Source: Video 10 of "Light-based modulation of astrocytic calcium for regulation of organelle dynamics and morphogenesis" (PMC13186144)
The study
The authors culture primary rat cortical astrocytes, use timed mercury-lamp illumination to change their calcium activity, and film organelles live to ask how different calcium patterns relate to organelle transport in astrocyte processes.

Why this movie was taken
It is one of a series, each with a different organelle marker, filmed with the brief, low-power light protocol (4 s, 7.3-9 mW, GFP filter set) used to produce local calcium spikes. Astrocytes co-express the calcium sensor GCaMP6f (green, brighter when calcium rises) and Glut4-mCherry (magenta), which the authors use to mark signaling vesicles, also called signaling endosomes. Single panel, Zeiss Airyscan Fast mode, one frame every 0.5 s; the printed clock runs from 25 s to 74 s. Playback 30 frames/s. Scale bar 5 µm. The moment of the light pulse relative to this clock is not stated. No drug treatment is mentioned for this movie.

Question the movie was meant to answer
How do Glut4-marked vesicles behave over time in an astrocyte given the brief light protocol, and is there any relation between their behaviour and the calcium signal?

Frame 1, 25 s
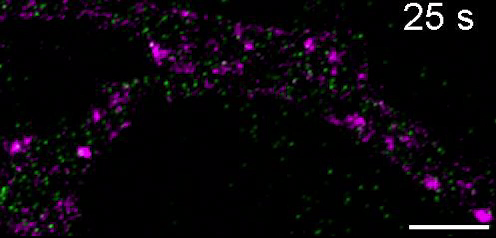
This astrocyte's branched process appears to be near resting calcium, with its Glut4-marked vesicles spread along every arm. GCaMP6f, a cytosolic sensor that brightens when calcium binds, gives only sparse, weak speckle. With so few photons, those grains are probably noise rather than calcium microdomains, and similar grains lie outside the cell. One slightly stronger patch, at the edge of the broad region below the thinner arm, could be a small local rise, but one frame cannot settle that.

Glut4-mCherry labels many faint puncta plus a few bright bodies about 1 µm across, several of them along the process margins and in the narrower arms. The bright ones are probably clustered vesicles or larger endosomes; the faint ones may be single carriers.

In other cells, Glut4 cycles between endosomes and the plasma membrane, and its carriers travel on microtubules by kinesin and dynein, with actin-based movement or tethering near the cortex. Calcium could act on this traffic by altering motor attachment, tethering or fusion; it is known, for example, to halt mitochondria through Miro. The experiment asks whether brief light-evoked calcium spikes accompany changes in vesicle movement. The pulse time is unknown, so this frame is not necessarily a pre-stimulus baseline, and motility cannot yet be judged.

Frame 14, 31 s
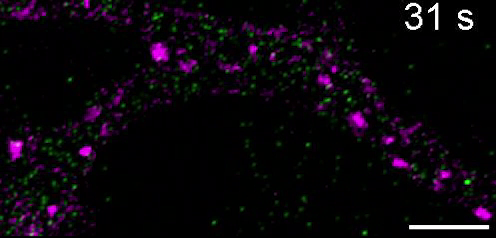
The astrocyte keeps its largest Glut4 bodies parked while smaller carriers move, with calcium still low. The bodies at the arm junction, at the broad region's margin and at the far end of the descending arm barely shift in 6 s, so they are probably tethered or between motor engagements.

Traffic stands out in the descending arm. Its cluster lingers until about 27 s and resolves into smaller puncta; one then appears to travel roughly 2 µm toward the junction, at around 0.5-0.7 µm/s. A neighbour moves about 1 µm the same way by 29 s, then pauses. At 29 s a third punctum appears beside the far body, possibly budding from it, and runs about 2 µm the same way at roughly 1.4 µm/s until it reaches that neighbour. Directed runs at this speed therefore occur before any visible calcium rise. Such run-and-pause movement fits microtubule motors, but polarity and soma position are unknown, so dynein cannot be assigned.

GCaMP6f shows no sustained rise. The patch suspected at 25 s vanished almost at once, suggesting noise. A brighter spot at 31 s, near the moving carriers, follows their movement and needs confirmation.

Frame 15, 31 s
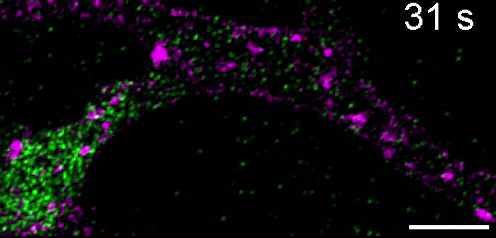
The astrocyte has switched on a local calcium rise: in under about 1 s, GCaMP6f brightens through the broad region and up the thinner arm, fading toward the junction, while the descending arm stays dim. The signal fills the cytosol there and the background outside the cell does not brighten, so this is probably genuine calcium, unlike the spot suspected beside the moving carriers, which has vanished and was likely noise. Release from the ER through IP3 receptors, amplified by calcium itself, could produce so quick a rise; calcium entry is also possible. Whether it began here or arrived from outside the field is not visible, nor is its link to the light pulse.

The Glut4 bodies at the margins of the active region hold their places, though the patch in the thinner arm looks smaller and broken up. Puncta in the dim descending arm also rearrange, so vesicle changes are not confined to high calcium, and one frame cannot show an effect.

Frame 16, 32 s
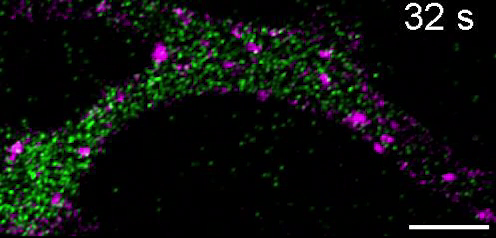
The astrocyte's calcium rise is spreading as a wave: within about a second GCaMP6f brightens through the rest of the thinner arm, across the whole junction and into the start of the descending arm. The far descending arm and the outer part of the upper arm remain dim. The earlier "local" rise was therefore the leading part of this wave, which travels away from the broad region, although its origin may lie outside the field.

The front covers roughly 14 µm, so its speed is probably 10-30 µm/s. Buffered calcium diffusing alone would likely take several seconds, which favours regenerative release, probably through ER IP3 receptors. The broad region stays bright, perhaps slightly past its peak.

Glut4 bodies at the junction and broad-region margin hold position as calcium rises around them. Smaller puncta still rearrange: one pair in the descending arm shifts under 1 µm, and a compact punctum appears at the junction's lower margin. Similar shuffling preceded the wave, so no immediate calcium effect is evident.

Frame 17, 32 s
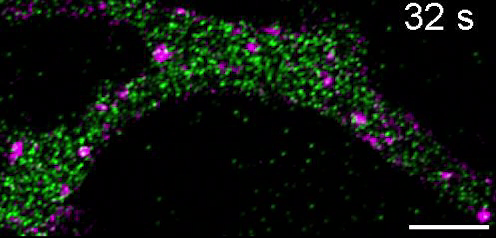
The astrocyte's calcium wave has crossed the junction and now runs out along both remaining arms, so nearly all of the visible process is active. GCaMP6f brightens along the descending arm almost to its far end, and more weakly in the outer upper arm, while the broad region and junction stay bright. If these two frames are 0.5 s apart, the front advanced roughly 6-10 µm, or 12-20 µm/s, within the earlier estimate. Reaching a narrow arm this fast without obvious fading at the junction again favours regenerative release, probably from the ER, over diffusion.

The large Glut4 bodies stay put as calcium reaches them, including the two in the far descending arm. Small puncta still shuffle by under 1 µm. The punctum recently noted at the junction's lower margin is gone, but focus drift or movement explains that as well as membrane fusion. Calcium has caused no clear immediate change in vesicle behaviour; slower effects remain possible.

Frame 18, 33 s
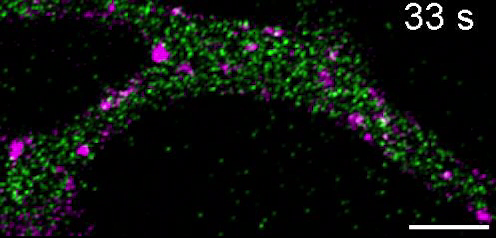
The astrocyte's calcium is already falling where the wave was first seen, while it still rises at the wave's far ends. GCaMP6f dims clearly in the broad region, especially along its lower margin, and through the thinner arm. The junction dims less, whereas the outer parts of the descending and upper arms go on brightening, the upper arm more than twofold. Recovery therefore follows the front in the same direction, leaving each stretch elevated for only about 1-2 s. Probably IP3 receptors close as high calcium inhibits them, while SERCA pumps refill the ER and plasma-membrane pumps and exchangers remove the rest; neither is visible here.

The large Glut4 bodies have kept their positions through both the rise and early fall. A small carrier at the broad region's margin, already on the move at 30-31 s, has instead travelled about 2 µm toward the bright margin body since the wave began there, at roughly 1.2 µm/s. The calcium peak neither stopped it nor was needed to start it. In the thinner arm, two separate puncta now look joined by a short chain of fainter ones, which resembles the shuffling before the wave and does not show a calcium effect.

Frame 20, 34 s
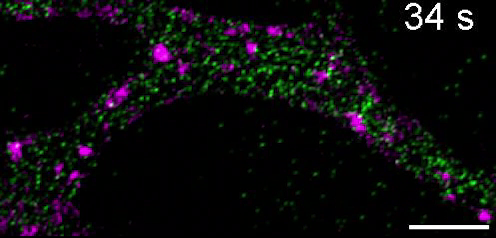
The astrocyte is clearing its calcium along the path the wave took. GCaMP6f has fallen close to its pre-wave level in the broad region and thinner arm. It now dims through the junction and outer upper arm as well, while the descending arm, reached last, keeps the strongest remaining patches. This supports recovery trailing the front, with each stretch elevated for roughly 1-2 s. GCaMP6f itself takes a few tenths of a second to decay, so calcium may be falling slightly faster than it appears to.

At the lower margin where the descending arm begins, a small Glut4 punctum and its larger neighbour, about 1 µm apart, become one elongated body within the last half second. The small carrier probably moved in and docked; fusion cannot be told from close overlap. The chain in the thinner arm also draws into a more compact cluster. Both follow the calcium peak, but clusters formed and split before the wave too, so causation is unproven. The large junction body remains parked.

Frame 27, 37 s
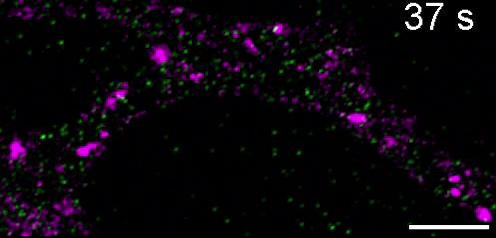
The astrocyte has finished clearing its calcium wave: GCaMP6f fades last in the descending arm and, by about 35-36 s, is back to sparse speckle throughout. The whole visible event lasted roughly 4-5 s, with no second rise, so pumps have probably restored resting calcium.

Vesicle traffic continues as calcium returns to rest. The small Glut4 carrier that advanced along the broad region's margin during the wave, about 1.6 µm from the bright body at 34 s, closes in and joins it at 35 s. Its run thus covers about 4 µm over 4-5 s, from before the wave to the end of recovery. The shared tail then shortens, as expected if the carrier docked or was absorbed. By 37 s the body stretches toward the thinner arm instead, perhaps as an emerging tubule. In the far descending arm, two puncta converge from opposite sides at roughly 0.6 µm/s, suggesting that transport there is bidirectional.

The large junction body stays parked, and the pair that joined where the descending arm begins remains one body. One carrier running straight through the wave argues against a general calcium-induced arrest, though a change in clustering remains possible.

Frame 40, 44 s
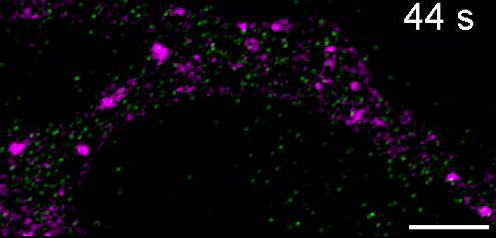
The astrocyte carries out its clearest long-range transport so far while calcium is at rest: GCaMP6f stays at sparse speckle throughout. The Glut4 body at the broad region's margin, which had stretched toward the thinner arm, rounds up by 38 s as a carrier becomes distinct just ahead of it. The stretch was therefore probably a tubule that pinched off. The carrier then runs along the arm's lower edge toward the junction, covering about 5 µm by 42 s at 1.1-1.5 µm/s, which fits a microtubule motor. It slips past the arm's other cluster without stopping. On entering the junction it slows to roughly 0.6 µm/s and dims, but a faint body can still be followed along the same margin to 44 s. Its motors may be sharing the load or meeting an obstacle there; partial dispersal or a small change in focus would also dim it.

The body formed where the descending arm begins breaks into dimmer patches from about 39-40 s, so the earlier joining was probably clustering rather than stable fusion. Other large bodies stay bright, making general focus loss unlikely.

This run begins about 5 s after the wave, but one carrier cannot show that calcium promoted it.

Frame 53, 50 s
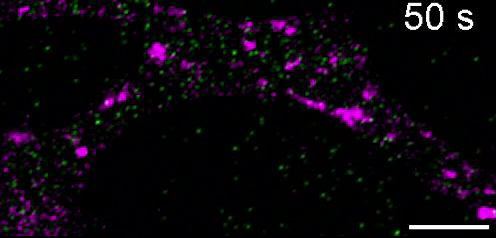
The astrocyte completes a long Glut4 run along the junction's lower margin, still at resting calcium. The faint carrier that slowed at the junction brightens again at 44-45 s, moves on along the margin and reaches 1.5-2 µm/s by 49-50 s. It can be followed in nearly every frame from the thinner arm, so this is probably one journey of about 15 µm since 38 s rather than a second carrier, although its identity is least certain around 44 s, when it is dimmest. By 50 s it is a streak about 2 µm long, with a second body close ahead, and nearly touches the cluster where the descending arm begins. The streak is probably a tubular carrier drawn out by motors, although carriers in file would look similar; docking is not yet shown. One track covered from end to end, with slow and fast stretches, suggests motors re-engaging on the same microtubule bundle.

That cluster had fragmented, but reassembles by about 46 s and then stays bright, supporting reversible clustering at a possible tethering site. The far body in the broad region becomes more diffuse, while the large junction body remains parked.

GCaMP6f shows no second wave. Rapid transport therefore does not require a concurrent calcium rise detectable here, though a delayed effect of the first remains possible.

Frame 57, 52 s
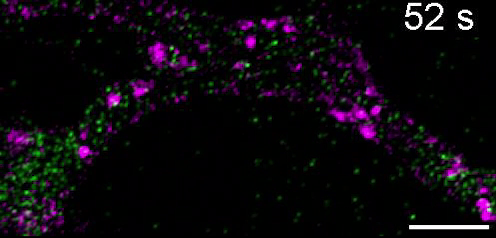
The astrocyte has started a second calcium rise about 21 s after the first, and this time from both visible ends. Within the last half second GCaMP6f climbs to about three times its resting level in the broad region, reaching into the thinner arm, and by as much in the far descending arm. The junction and the descending arm's start, between them, stay at rest. In the first wave the far arm lit last, so it is now probably a separate starting point, or a wave is entering there from outside the field. ER stores that have refilled and IP3 receptors that have recovered could allow this; a new stimulus or calcium entry is also possible.

The streak-like Glut4 carrier reached its target before this rise. It shortens to a compact body and merges with the cluster by about 51 s, so docking is now supported, though fusion is not resolved. The cluster then loosens, and a bright body separates on its far side, about 1 µm into the descending arm, perhaps as onward cargo. Loosening began just before GCaMP6f visibly rose, so this calcium rise is unlikely to have triggered it. In the thinner arm, one punctum also moves about 1 µm toward the junction.

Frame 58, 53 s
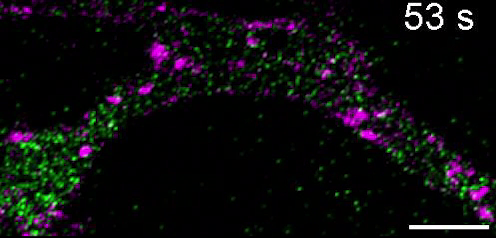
The astrocyte's second calcium rise is growing at both ends and advancing inward. GCaMP6f strengthens in the broad region, particularly its lower part, and along the thinner arm, while the far descending arm now reaches its strongest level of this event. Between them the signal falls off: it is weaker toward the start of the descending arm and only faint across the junction. This gradient, highest at the two ends and lowest between, shows two fronts converging rather than a repeat of the first wave's one-way sweep. The front in the descending arm moves at roughly 10 µm/s, which still favours regenerative release, probably from the ER.

The large Glut4 body at the junction and the one at the broad region's margin stay parked through the rise. Smaller vesicles rearrange: where the descending arm begins, the loosened cluster draws partly back together, weakening the idea that it was releasing onward cargo. The far-arm stack resolves into two bodies about 1 µm apart, and puncta along the junction's upper margin form a chain, or perhaps a tubule. Similar changes occurred at resting calcium, so no specific calcium effect is evident.

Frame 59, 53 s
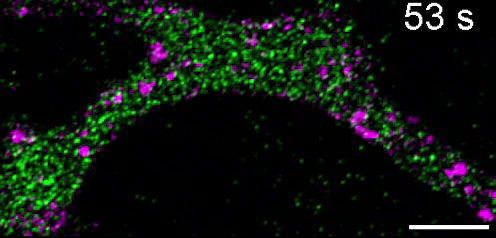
The astrocyte's two calcium fronts now meet. Within about half a second GCaMP6f goes from faint to strong across the thinner arm, the whole junction and the base of the upper arm, and the start of the descending arm fills as well, the last stretch to rise. The outermost descending arm is meanwhile already dimming, so it is ahead of the junction in time, as expected if it was a second starting point. The front from the broad-region side crosses about 12 µm in half a second or less, at least 25 µm/s, although the junction's earlier faint rise blurs it. Such speed again favours regenerative release, probably through ER IP3 receptors already primed by that faint rise.

The parked Glut4 bodies at the junction and the broad region's margin hold position. The junction's upper chain breaks into separate puncta, favouring carriers in file over a tubule. In the far descending arm, as calcium there passes its peak, one bright body gives way to two smaller ones about 1.5 µm apart, through splitting or separation. Similar splitting occurred at rest, so calcium need not be the cause.

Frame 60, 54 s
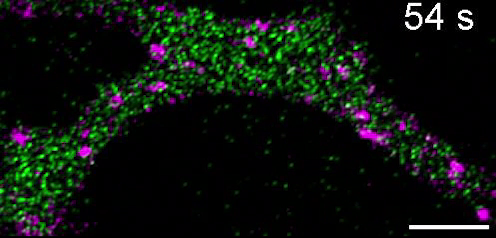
The astrocyte's second calcium rise is now centred on the junction and the start of the descending arm, where the two fronts met, while both ends where it began recover. GCaMP6f stays strong across the junction, the base of the upper arm and the inner descending arm, thins in the broad region, and falls further in the outermost descending arm. Recovery thus again trails each front, but now from two sides. Where fronts meet, each runs into tissue the other has just activated and can go no further, probably because IP3 receptors there are refractory. The inner descending arm rises about as strongly as it did in the first wave, so release there was not weakened.

Where the descending arm begins, the partly regrouped Glut4 cluster separates into two bodies about 1.3 µm apart, the lower one stretching along the arm. In the thinner arm, a bright punctum probably steps about 0.8 µm toward the junction. The large junction body and the broad-region margin body stay parked. This splitting coincides with raised calcium, but the same cluster split at rest, so no calcium effect is established.

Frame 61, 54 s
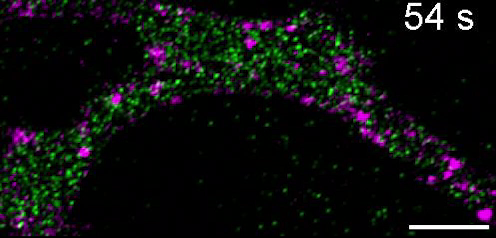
The astrocyte is now clearing its second calcium rise everywhere. GCaMP6f dims across the junction and the base of the upper arm and further in the broad region, thinner arm and descending arm, though all remain above resting speckle. The outer descending arm falls fastest, having risen first. One route did fail this time: the outer upper arm, which brightened strongly in the first wave, gained only a slight signal before fading, so the event died out soon after entering it. Its ER stores or IP3 receptors may not have recovered, or the wave may simply have been smaller there. SERCA and plasma-membrane pumps are probably removing the calcium, as after the first wave.

Where the descending arm begins, the lower Glut4 body that had stretched along the arm thins into a short chain of smaller puncta, while its upper neighbour holds position. The stretch was therefore probably clustered carriers spreading out, although a breaking tubule would look similar. The large junction body and the broad-region margin body stay parked. The cluster disperses during falling calcium, but it also fragmented at rest, so calcium dependence remains unproven.

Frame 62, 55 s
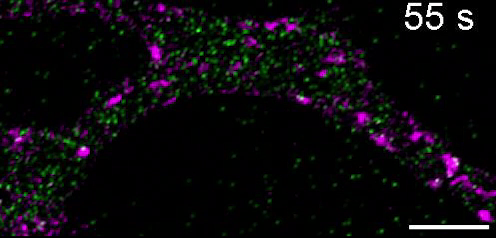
The astrocyte is nearing the end of its second calcium rise. GCaMP6f has fallen throughout: the junction, broad region and thinner arm remain somewhat above resting speckle, while the outermost descending arm is almost at rest. The stretches that rose first are thus not all last to clear, and the far arm has run its whole course in about 2 s. Pumps are probably outpacing any remaining ER release.

Where the descending arm begins, the short Glut4 chain draws back into a compact body about 1.8 µm from its upper neighbour, favouring clustered carriers over a tubule breaking up. Several puncta in the thinner arm, and two in the far descending arm, now stretch along the arm's axis. Motors may be pulling out tubules or moving carriers in file; a single frame cannot separate these. The large junction body and the broad-region margin body stay parked.

This stretching comes as calcium falls in both arms, but similar shapes appeared at rest, so it does not establish a calcium effect.

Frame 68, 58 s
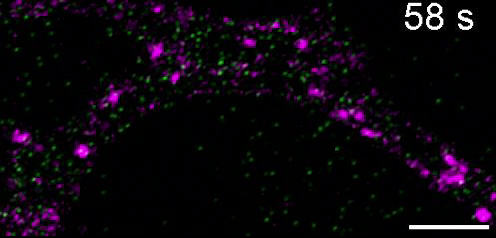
The astrocyte has ended its second calcium event: GCaMP6f falls to sparse speckle by about 56 s, so this one, like the first, lasted roughly 4-5 s before the pumps restored rest.

Directed Glut4 traffic continues. One punctum leaves the outer side of the junction and crosses inward in regular steps, covering about 2 µm at 0.8-0.9 µm/s, away from the descending arm. Along the lower margin, a body creeps about 1 µm inward until 56 s and then dims. From 57 s, puncta appear progressively nearer the cluster at the descending arm's start, reaching it by 58 s. They could be one carrier running outward at about 2 µm/s, or separate vesicles brightening in turn, so opposing traffic on that margin is only suggested here.

That cluster's lower body stretches into a streak and disperses, while a new body lies further down the arm by 58 s. Further out, puncta gather into one large cluster, including one that travels about 1.5 µm. The large junction body stays parked.

These movements follow calcium recovery, but comparable runs occurred at rest before it, so a delayed effect remains only possible.

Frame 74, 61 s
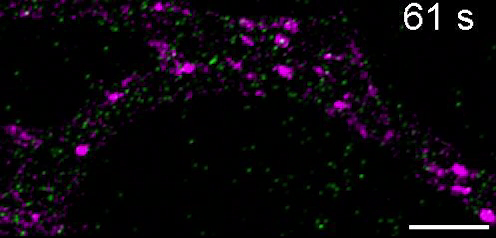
The astrocyte, back at resting calcium (GCaMP6f stays sparse speckle), now moves Glut4 cargo inward from the descending-arm side of the junction. A body near that arm's base brightens at 58 s, probably by gathering carriers or entering focus. It pauses for about a second, then travels about 2 µm into the junction, reaching roughly 1.6 µm/s. Such a stop-then-run suggests motors engaging on, or release from, a tethered body. The punctum already crossing inward continues about 1.3 µm but slows. The cluster where the arm begins first draws its two bodies together, then dims and shifts about 1 µm the same way.

In the far arm, the large cluster breaks into pieces and regroups as two bodies, again favouring reversible clustering. The long-parked junction body loosens toward its neighbour in the last half second, which needs confirmation, while the broad-region margin body stays put.

This inward traffic follows the second wave by a few seconds, but the clear run after the first went the opposite way along the process, so no consistent directional response emerges.

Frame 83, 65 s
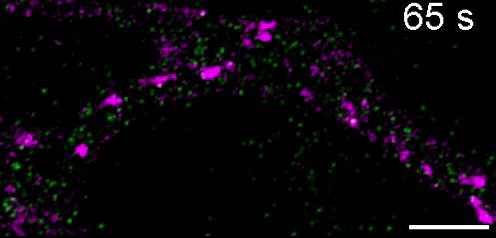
The astrocyte hauls a large Glut4 body across the junction at resting calcium, GCaMP6f showing only speckle. The body that had just entered from the descending-arm side continues toward the thinner arm for about 5 µm in 4 s, mostly at 1-1.7 µm/s with one brief slowdown. It looks larger from 62 s, perhaps having gathered carriers. Such speeds fit microtubule motors, and show that size alone does not keep bodies parked.

The long-parked junction body's loosening is now confirmed: after 61 s it breaks into a dim, patchy cloud at its old position, with about a third of its former brightness. Its neighbour, already a separate body before this, moves about 1.6 µm toward the thinner arm by 63 s and by 65 s is drawn into a streak about 2 µm long. Some of the parked body's vesicles may have joined it, since a faint trail links the two at 61-62 s. The parked body was therefore probably a tethered cluster coming apart, not one organelle set free. The broad-region margin body stays put.

In the descending arm, a streak briefly extends outward from the basal cluster at 64 s, and puncta then lie further along, possibly outbound carriers.

The loosening comes several seconds after the second calcium rise, but none followed the first, so a delayed calcium effect remains a guess.

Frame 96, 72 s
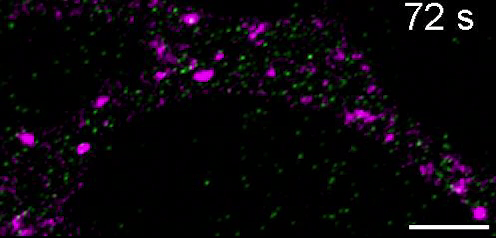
The astrocyte stops its large cross-junction haul, still at resting calcium. The big Glut4 body stays within about 0.6 µm for 7 s near the thinner arm, so its motors have probably disengaged or it has been tethered. A small companion joins it repeatedly, then lies about 1.5 µm away by 72 s. The neighbour that had streaked toward the thinner arm rounds up by 66 s and goes no further.

The dispersed junction body re-forms at its old position: a compact bright body is back by 67-68 s and persists, though it fluctuates. Vesicles regather at the same place, which favours a lasting tethering site there over a single parked organelle.

Traffic continues elsewhere. After 71 s, a punctum on the junction's upper margin probably runs about 2 µm toward the upper arm, at 1.3-2 µm/s. In the descending arm, a body creeps inward roughly 1.5 µm over 6 s, and the basal cluster regroups. The broad-region margin body remains fixed.

GCaMP6f stays sparse speckle. Repeating the 21 s interval would put a rise near 73 s, though two events cannot establish a rhythm. Parking and running at the same resting calcium point to local motor or tether control.

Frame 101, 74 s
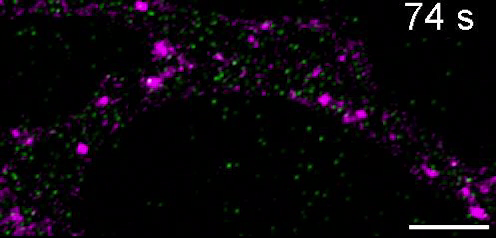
The astrocyte restarts its paused cross-junction haul at resting calcium. After 72 s, the big Glut4 body moves about 3 µm into the base of the thinner arm at 1.3-2 µm/s. By 74 s it overlaps a smaller body ahead, then trails a short chain. The earlier stop was therefore a pause, and motors probably re-engaged or a tether let go. The chain could be a tubule or carriers in file. The re-formed junction body stays at its old site and is bright again.

Along the upper margin, the suspected run is confirmed: that body travels about 3 µm further into the upper arm at roughly 1.3 µm/s. At the descending arm's start, a body separates from the basal cluster and moves about 1 µm inward. The broad-region margin body stays fixed, while the far body there fragments.

GCaMP6f shows no rise near 73 s, so a strict 21 s rhythm gains no support. Across the movie, a one-way wave and a two-ended rise pass without a consistent, immediate change in traffic, and long runs occur at rest; a subtle or delayed effect would need many tracks.

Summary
The astrocyte combines two processes in one branched arm: brief calcium rises and continuous vesicle traffic. GCaMP6f is near rest at 25 s. At about 31 s calcium rises in the broad region, then crosses the thinner arm, junction and descending arm within roughly 1-2 s at about 15-20 µm/s. It recovers in the same order and is at rest by 35-36 s. The second rise, at 52 s, begins at both visible ends, the broad region and the far descending arm. Its two fronts meet near the start of the descending arm at 53 s, and it ends by about 56 s. It barely enters the outer upper arm, which the first wave had filled. The speeds suggest regenerative ER release followed by pump-driven clearance, neither seen directly; the study's own IP3 receptor knockout astrocytes, which lose lamp-evoked rises, support IP3 receptors.

Throughout, Glut4 carriers pause, cluster, separate and run at about 0.5-2 µm/s, probably on microtubules. One runs before the first wave (29-30 s), one straight through it (30-35 s), and one goes probably about 15 µm along a single margin at rest (38-51 s). Further clear runs come at 58-65 s and 71-74 s. The broad-region margin body keeps its place throughout. The junction body holds until 61 s, disperses, then re-forms at the same site by 67-68 s.

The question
The movie answers the first part clearly: Glut4 vesicles alternate between parking, reversible clustering and directed runs both ways along the process. It answers the calcium part only partly. During both rises (31-34 s and 52-55 s) the largest bodies hold position, one small carrier runs on through the first, and the vesicle pattern changes from frame to frame no faster or slower than at rest afterwards. The longest runs come at low calcium, so a concurrent detectable rise is not required. I see no consistent, immediate arrest or acceleration, but run frequency was not counted, so a subtle or delayed effect remains possible. This is one cell with two rises, an unknown pulse time, a short baseline and no unstimulated control, so neither rise can be tied to the light.

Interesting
1. The first wave travels one way, but the second starts at both ends and converges (compare 31-33 s with 52-53 s), while the outer upper arm hardly responds. The far descending arm may hold its own release site, or a wave may re-enter from outside the field; the upper arm may still be refractory. The two-ended start and the weak arm are clear; the causes are guesses. Filming the whole cell faster, with an ER calcium sensor and paired stimuli, would test them.

2. The broad-region margin body stays fixed from 25 to 74 s, yet takes in a carrier at 35 s and appears to release one at 38 s; the junction body disperses and regathers at one place. Both could be tethered sorting sites. I am sure of the positions, moderately sure of the exchange. Photoactivated Glut4, endosomal markers and actin disruption would test this.

3. Cargo crosses the same junction in opposite directions at different times: toward the descending arm along the lower margin (38-51 s), away from it at 59-65 s. Opposing motors or mixed microtubule polarity could explain this. Directionality is fairly secure, though crowding makes some identities uncertain. EB3 comets with Glut4 tracking, then kinesin or dynein inhibition, would separate these.

